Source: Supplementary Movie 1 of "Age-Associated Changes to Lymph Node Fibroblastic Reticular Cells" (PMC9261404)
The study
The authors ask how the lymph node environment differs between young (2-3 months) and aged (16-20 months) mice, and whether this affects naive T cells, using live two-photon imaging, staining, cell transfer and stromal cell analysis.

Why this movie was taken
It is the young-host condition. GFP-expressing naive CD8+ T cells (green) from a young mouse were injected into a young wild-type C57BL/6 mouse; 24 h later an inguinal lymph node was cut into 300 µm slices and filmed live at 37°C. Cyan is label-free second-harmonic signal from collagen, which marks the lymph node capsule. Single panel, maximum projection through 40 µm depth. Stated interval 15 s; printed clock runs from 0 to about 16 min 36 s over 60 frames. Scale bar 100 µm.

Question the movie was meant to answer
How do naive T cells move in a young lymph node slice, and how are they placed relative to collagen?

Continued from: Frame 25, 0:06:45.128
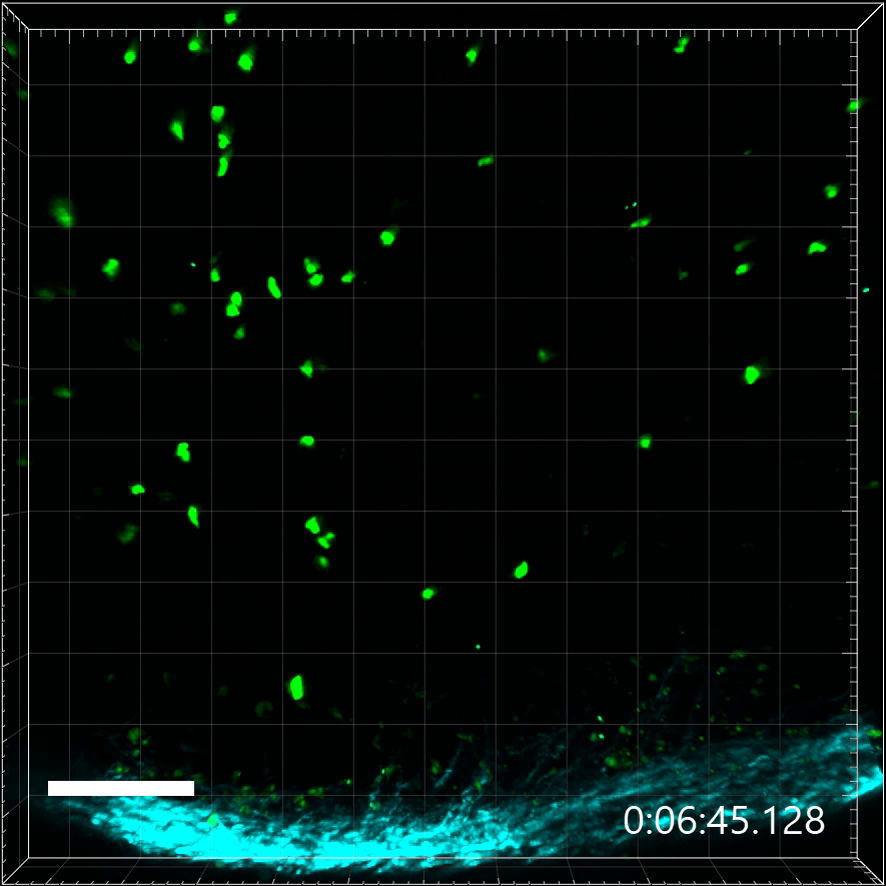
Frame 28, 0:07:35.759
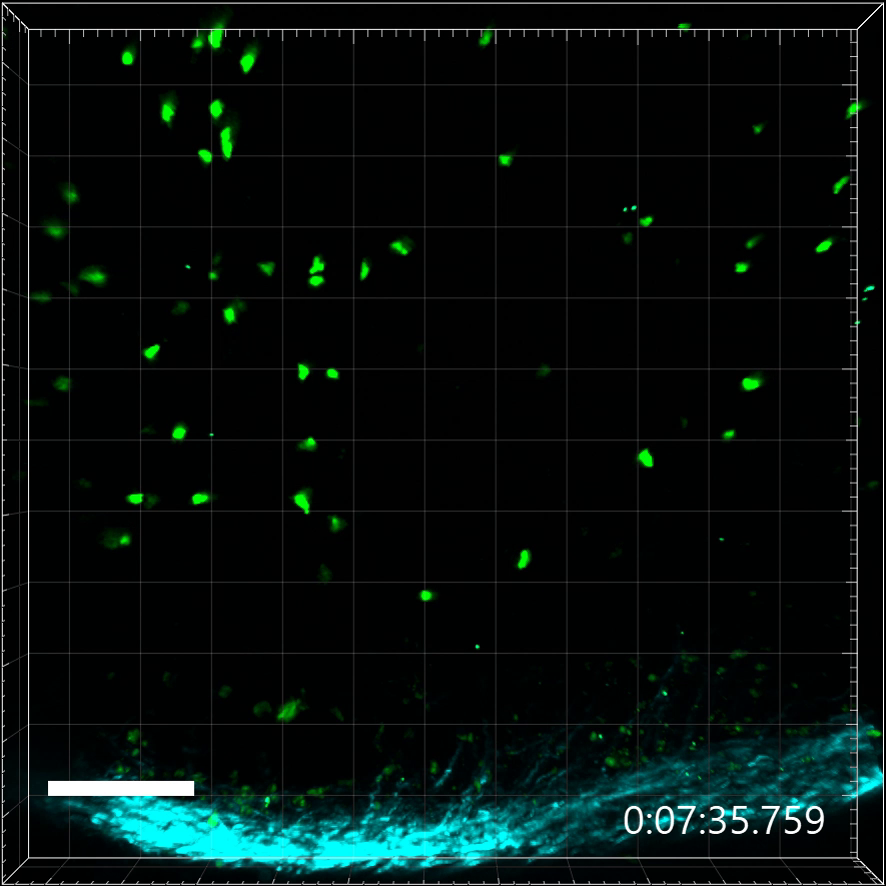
The naive T cells can hold a course even in the sparse band. The cell nearest the capsule kept its new heading, crawling about 17 µm further toward the collagen in 51 s (near 20 µm/min). It then dimmed with tens of microns to go, probably descending in depth, while a round cell at the band's edge stayed put throughout, probably paused. Another, deeper in, travelled about 17 µm inward, slowly at first and then stretching as it sped up, so opposed courses persist.

The single file held its line while its rear cell closed up about 12 µm and overlapped the next. That modestly supports a shared track, perhaps a reticular fibre.

One close pair merged and reopened almost in place, while in another one partner faded away, favouring depth separation there over adhesion. A blurred outline opened into two dim cells about 27 µm apart.

In the dense region, one cell curved about 12 µm from upright to transverse, turning as it crawled. Nearby cells brightened while another faded over 14 µm, again suggesting depth migration.

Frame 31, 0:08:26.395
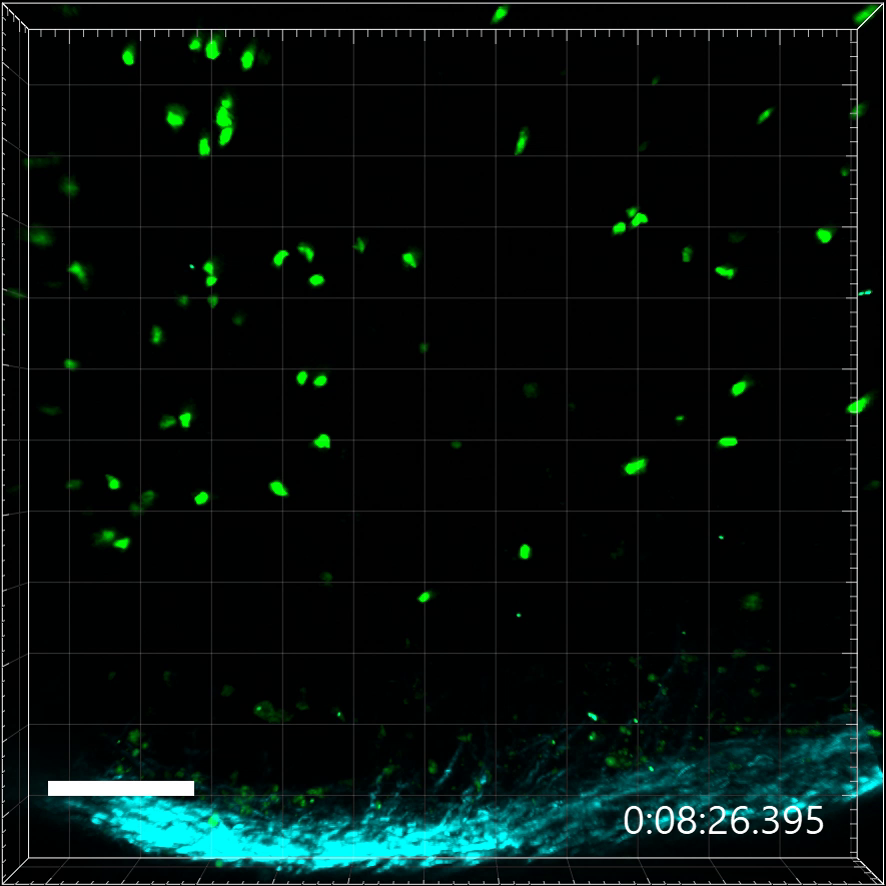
The naive T cells keep forming and leaving close associations as each crawls on its own course. In the dense region, one member of a stacked pair moved off about 11 µm while the other stayed, opening their centres to about 21 µm. Nearby, a bright outline opened into two cells about 22 µm apart, both dimming. Yet the overlapping cells farther inward were joined by another that closed in about 8 µm; a shared track is possible, but so is crossing in depth.

One cell swung from upright to transverse, then crawled about 18 µm with a longer last step, as expected if it sped up after repolarising. Between the main groups, two cells ran about 16-19 µm on nearly parallel courses away from the capsule, one stretching into a spindle, while others moved 8-12 µm toward it.

The round cell at the sparse band's edge stayed paused. A cell nearer the collagen faded almost in place as another, elsewhere in the band, brightened, which suggests depth migration rather than attachment to the capsule.

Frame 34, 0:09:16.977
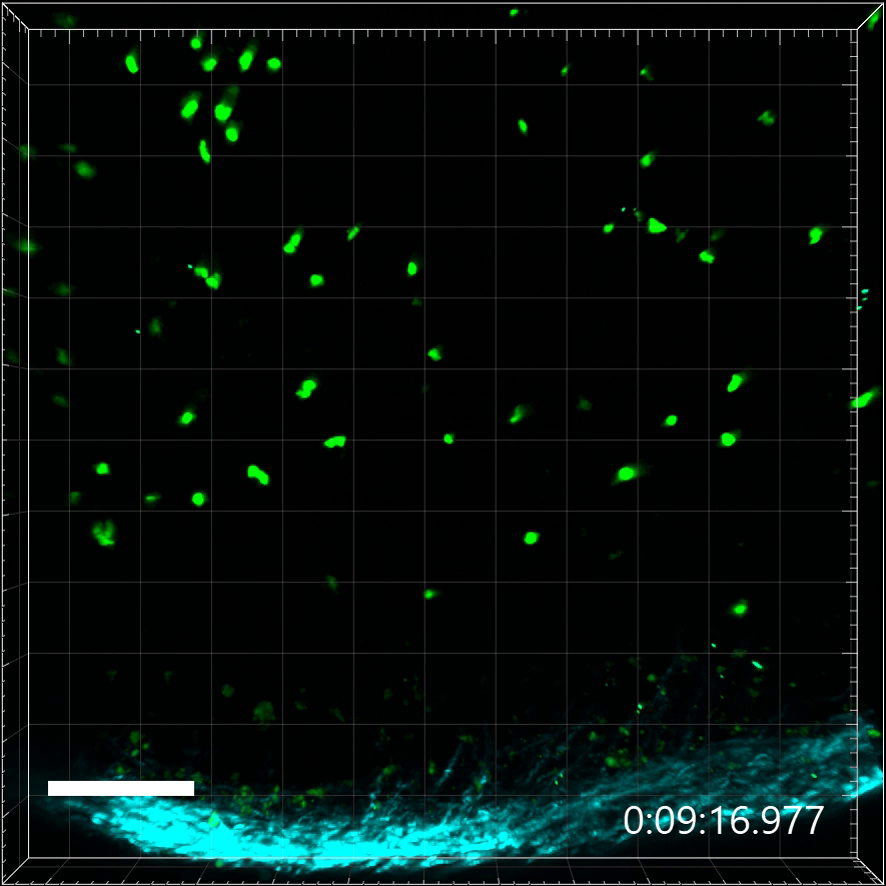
The naive T cells are still meeting and parting rather than settling into clusters. In the dense region, two pairs closed from about 12 and 18 µm apart into two-lobed outlines, while a bystander beside one pair hardly moved. Shared reticular footing or an unseen dendritic cell could bring cells together, as could crossing in depth. Farther along the slice, two members of a tight trio moved in opposite directions, widening their gap from about 16 to 34 µm, which argues against lasting adhesion between them.

Single cells also hold courses: one crawled about 16 µm obliquely away from the capsule in three similar steps, near 20 µm/min, ending stretched. Another went about 19 µm toward the capsule, speeding up after a slow first step and brightening, probably as it came into focus.

At the sparse band's edge, one cell first held still, then moved about 10 µm inward, so its pause was reversible; another barely shifted. Nearer the collagen, a dim cell sharpened over about 10 µm, mostly along the capsule, without joining it.

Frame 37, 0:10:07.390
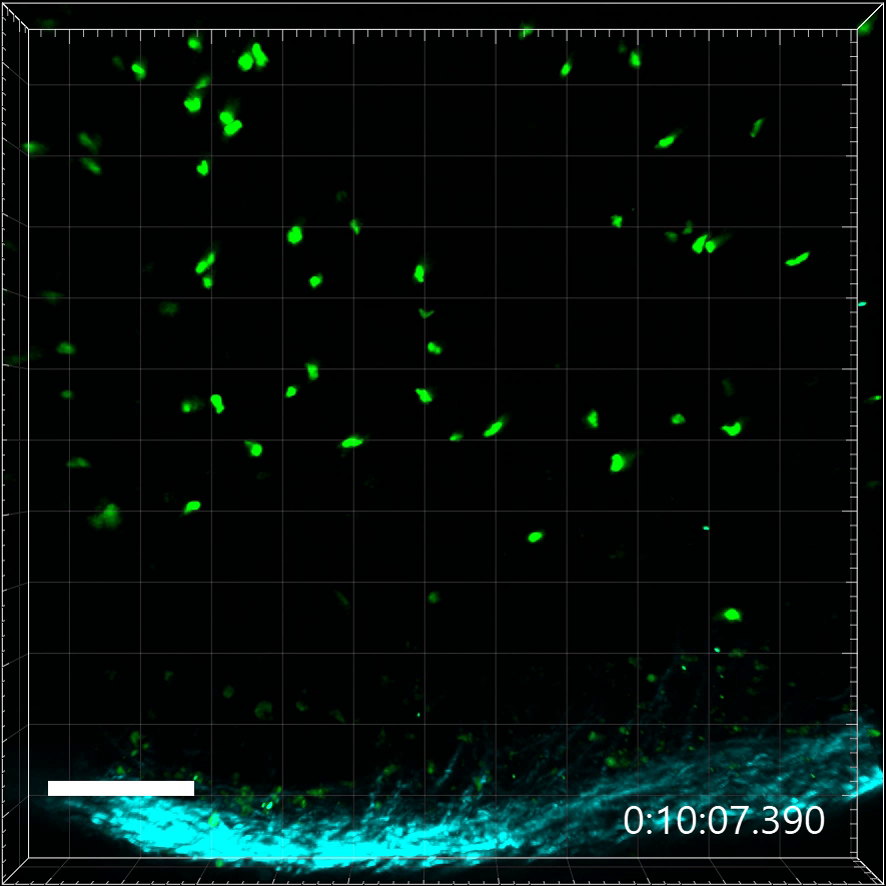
The naive T cells keep regrouping as individuals move through shared space. One two-lobed outline in the dense region opened into separate cells about 20 µm apart, so that association was brief. Deeper in, two other pairs closed from about 16-20 µm to 8-10 µm apart. Such turnover fits independent crawling better than lasting adhesion, though depth overlap could mimic some of it.

Two cells farther along the slice ran opposite ways. One crawled about 18 µm obliquely away from the capsule, the other about 20 µm toward it. Each had a short first step, then stretched and sped up, as expected when a dominant front forms. A third held a steadier course toward the capsule, about 18 µm along its long axis, near 22 µm/min.

Two dim cells brightened almost in place while two bright ones elsewhere faded, again suggesting depth migration in both directions. In the sparse band, the brighter cells shifted only about 3-7 µm, probably pausing, and none joined the collagen.

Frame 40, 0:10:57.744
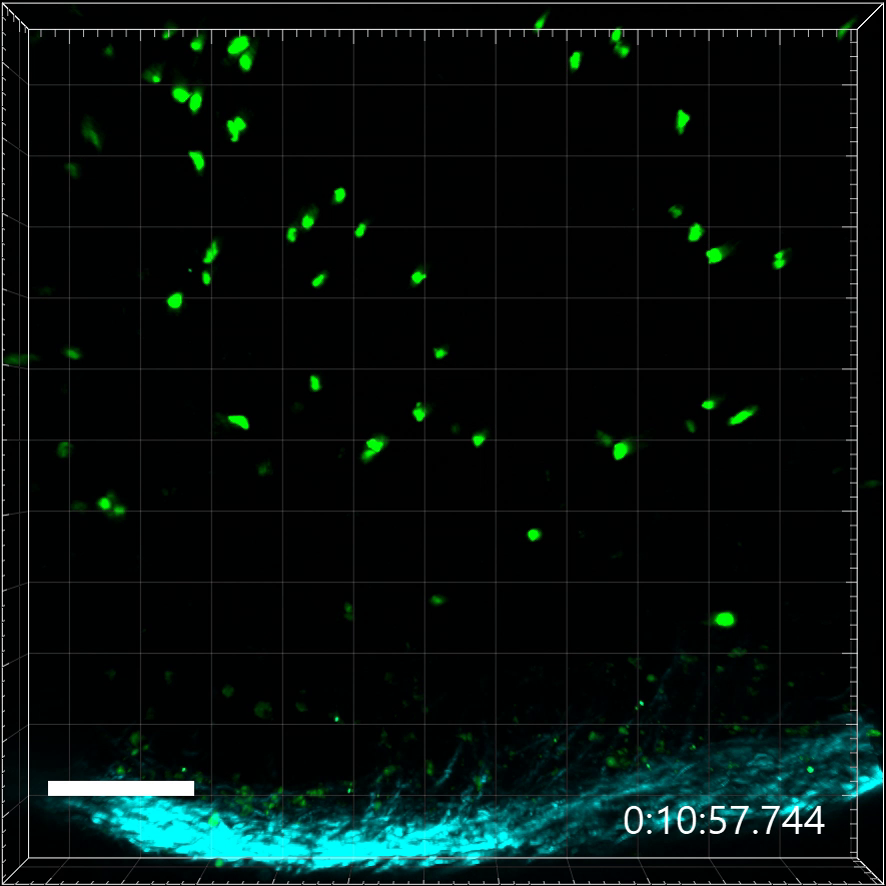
Most naive T cells are parting again, as expected of surveying cells. One two-lobed outline farther along the slice opened steadily to about 21 µm between cells. In the dense region, a compact outline became two cells about 14 µm apart, one shifting inward while the other stayed put. A third pair stayed joined, so shared footing or overlap in depth remains possible.

Three cells in the dense region are exceptions: each has held within about 7 µm of one spot since 0:00 while others came and went beside it. In other work, T cells arrest on dendritic cells showing much antigen (PMC6743022), but naive cells in an unimmunised host need not meet any, and poorly motile or dying cells could look the same.

Crawling otherwise continues to combine with steering. One cell curved about 19 µm toward the capsule and then sideways, near 23 µm/min, swinging from upright to transverse. Another went about 17 µm inward and turned upright, probably moving its front as it travelled.

Two dim cells brightened almost in place while several others faded, again favouring depth migration over slice drift. In the sparse band, the brightest cells shifted at most 6 µm, probably pausing away from the collagen.

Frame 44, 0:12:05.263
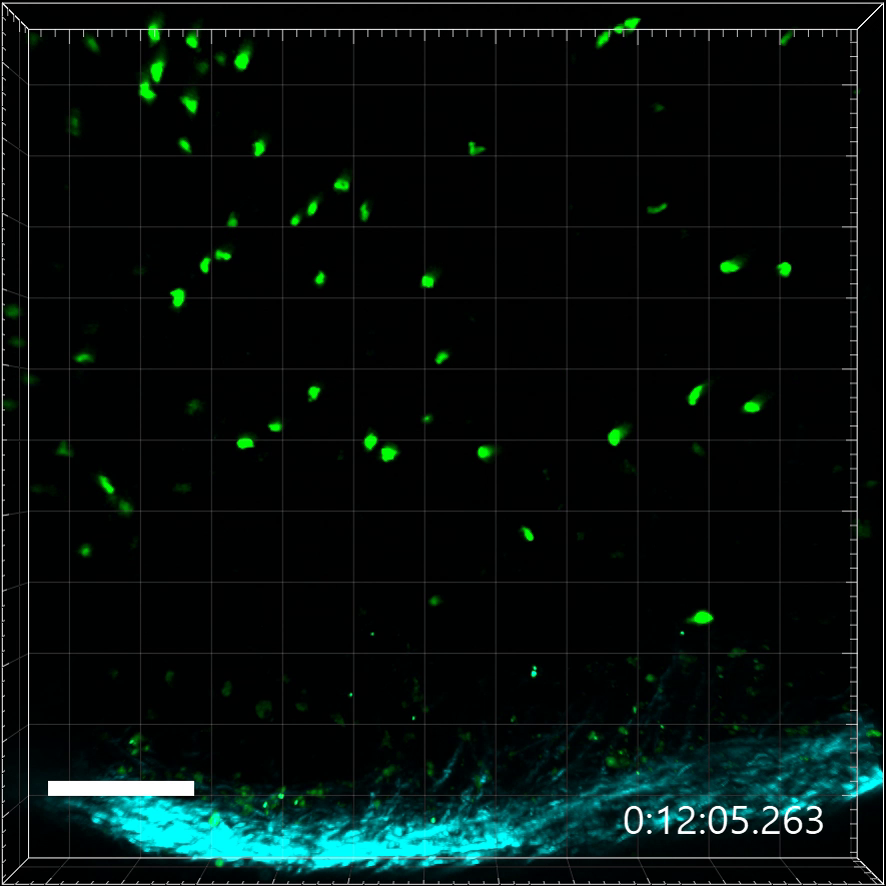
The naive T cells keep exchanging neighbours, which fits surveying. In the dense region, one member of a touching pair crawled about 23 µm sideways in 68 s, near 21 µm/min, and drew up beside another cell while its former partner stayed put. Deeper toward the sparse band, a two-lobed pair opened to about 15 µm, and an elongated outline resolved into two cells about 24 µm apart.

Three aligned cells advanced 7-11 µm inward with their spacing preserved, while a cell nearby barely shifted. This modestly supports a shared, unseen reticular track over bulk tissue drift.

The bright cell closest to the collagen ended its pause, crawling steadily about 15 µm along the capsule, near 13 µm/min, without joining it. Proximity to collagen therefore does not stop crawling.

Elsewhere, one cell faded while travelling about 18 µm, mainly along the capsule's direction, and another emerged almost in place with a branched outline, again suggesting depth migration.

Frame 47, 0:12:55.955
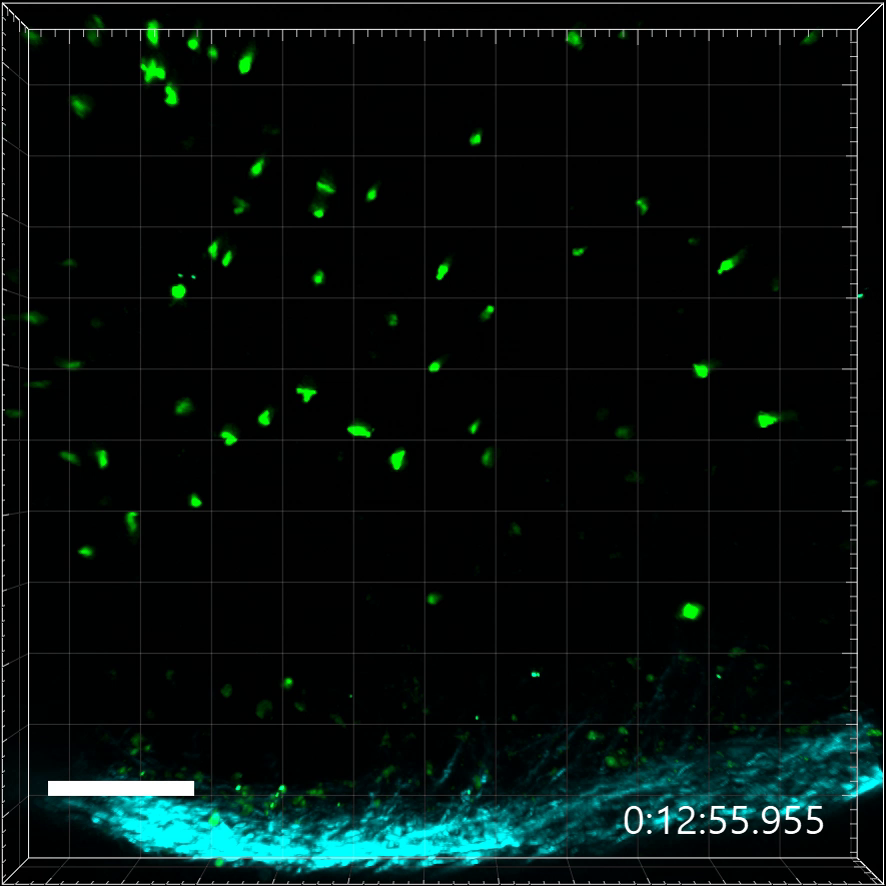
The naive T cells keep trading neighbours, but not every meeting is brief. Two neighbours nearest the sparse band crawled steadily apart, widening their gap from about 15 to 34 µm in 51 s. In the dense region, two others closed into one lobed outline as a third approached. A file of three became two outlines: the rear cell thinned and merged with the middle one, while the lead cell slid back about 11 µm. If they shared a track, it was neither one-way nor lasting.

A close pair swung together from transverse to upright. They belong to a group of two or three cells that has stayed within about 20 µm for over four minutes, through overlaps that blur identity, so shared footing or repeated contact is plausible there.

One cell stretched into a spindle, then compacted about 13 µm inward. Another forked with little displacement, probably with competing protrusions.

Several cells farther along the slice faded nearly in place, while a dim cell elsewhere brightened over 13 µm, so depth migration remains likely, though local shift could contribute. The bright cell closest to the collagen slowed and rounded after about 9 µm, without joining it.

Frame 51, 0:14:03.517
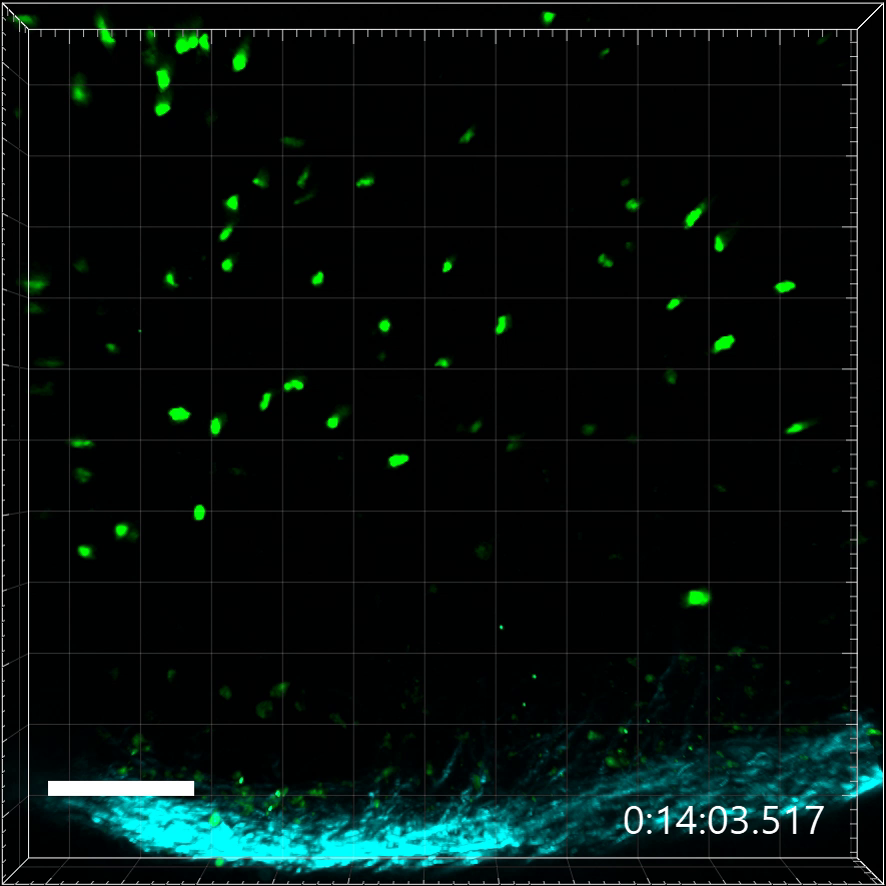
Most naive T cells keep surveying singly, and the branched shape and one pause seen earlier prove temporary. In the dense region, the forked cell lost its side protrusion and shifted about 10 µm sideways, as expected if one front won. A neighbour crawled about 18 µm transversely, slowing step by step to a stop, while a third held its place.

A close pair opened from about 11 to 21 µm as one member moved inward and the other barely shifted, so any common footing did not bind them for good.

Farther along the slice, one cell crawled about 24 µm inward over 68 s, near 21 µm/min, while another stretched and ran about 20 µm along the capsule's direction. Two more brightened there within one interval, and another soon emerged almost in place. Depth migration is likely, but local tissue shift remains possible.

The bright cell closest to the collagen left its pause, turning and moving about 10 µm inward, so collagen is not holding it.

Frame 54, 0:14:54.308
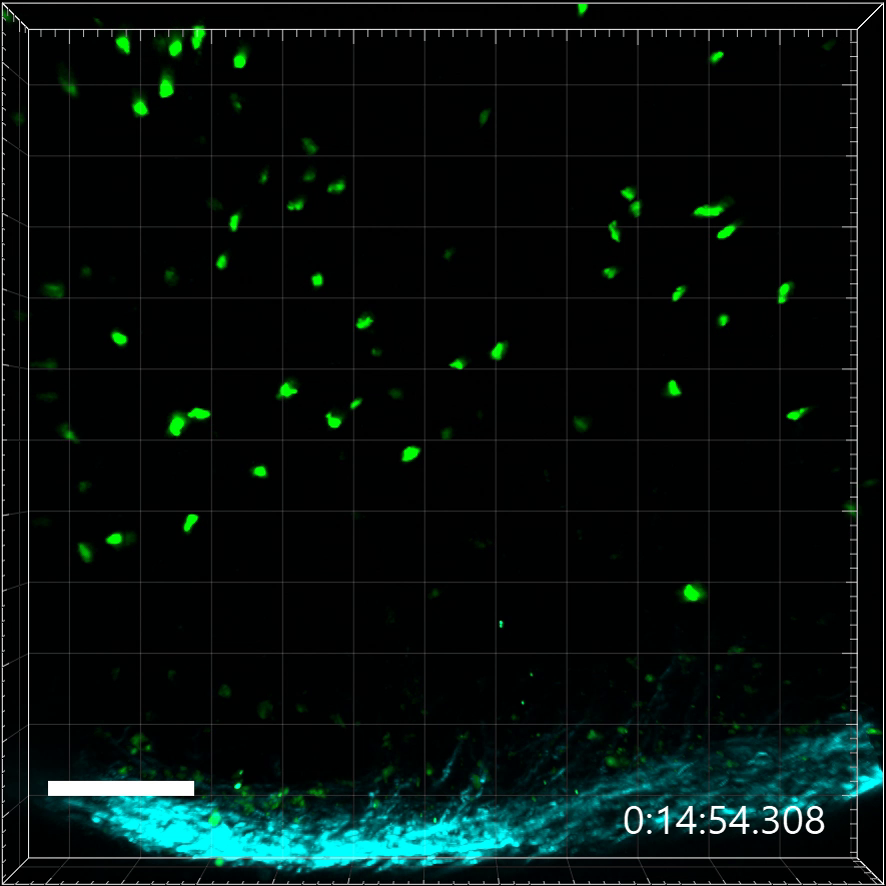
The naive T cells keep changing neighbours, with pairs forming and opening at once in the dense region. Two cells about 22 µm apart closed into one outline, and another crawled about 14 µm to reach a large neighbour that stretched upright almost in place. Close by, a dim cell emerged from beside a bright one, and their gap reached about 20 µm. Contact or crossing in depth could explain either.

Single cells still choose separate courses: one travelled about 18 µm toward the capsule, slowing in its last step, whereas one in the far cluster turned upright, moved about 16 µm away from it and shrank to a small outline, probably sinking in depth. Cells near this second one brightened, which favours separate depth migration there and weakens the local tissue shift left open earlier.

The bright cell closest to the collagen rounded and shifted only about 5 µm, so its latest inward run has lapsed into another probable pause.

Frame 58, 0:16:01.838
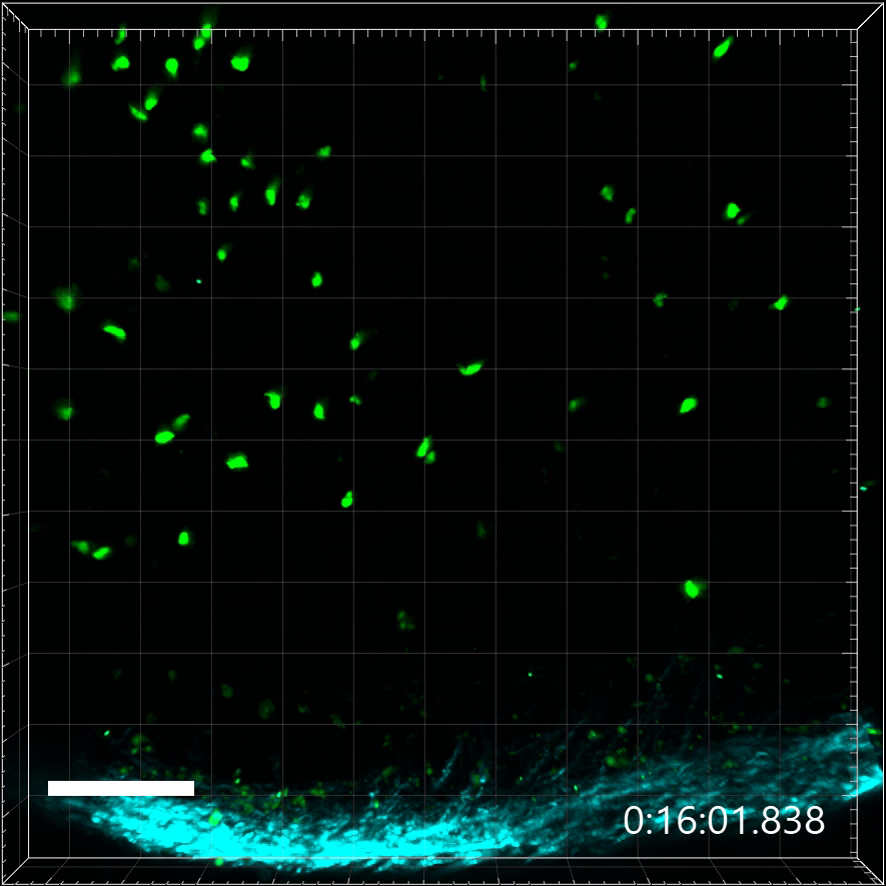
The naive T cells are still crawling singly and re-pairing, by an asymmetric route here: one cell travels while its future neighbour stays. In the dense region, one ran about 20 µm in 68 s and joined a nearly stationary cell in a single outline; another crawled about 19 µm at a steady pace to within 8 µm of a bright cell that shifted little. A shared fibre or crossing in depth could explain either.

Deeper in, two cells ran sideways in the same general direction, about 18 and 25 µm, while a neighbour moved about 14 µm inward and another stayed put. Several cells among them brightened as others faded in the far cluster. Steady bright cells in both areas favour depth migration, but this opposite regional pattern keeps slight slice tilt possible.

At the sparse band's edge, a cell emerged almost in place, probably rising into depth. The bright cell closest to the collagen shifted only about 3 µm, prolonging its pause without joining the capsule.

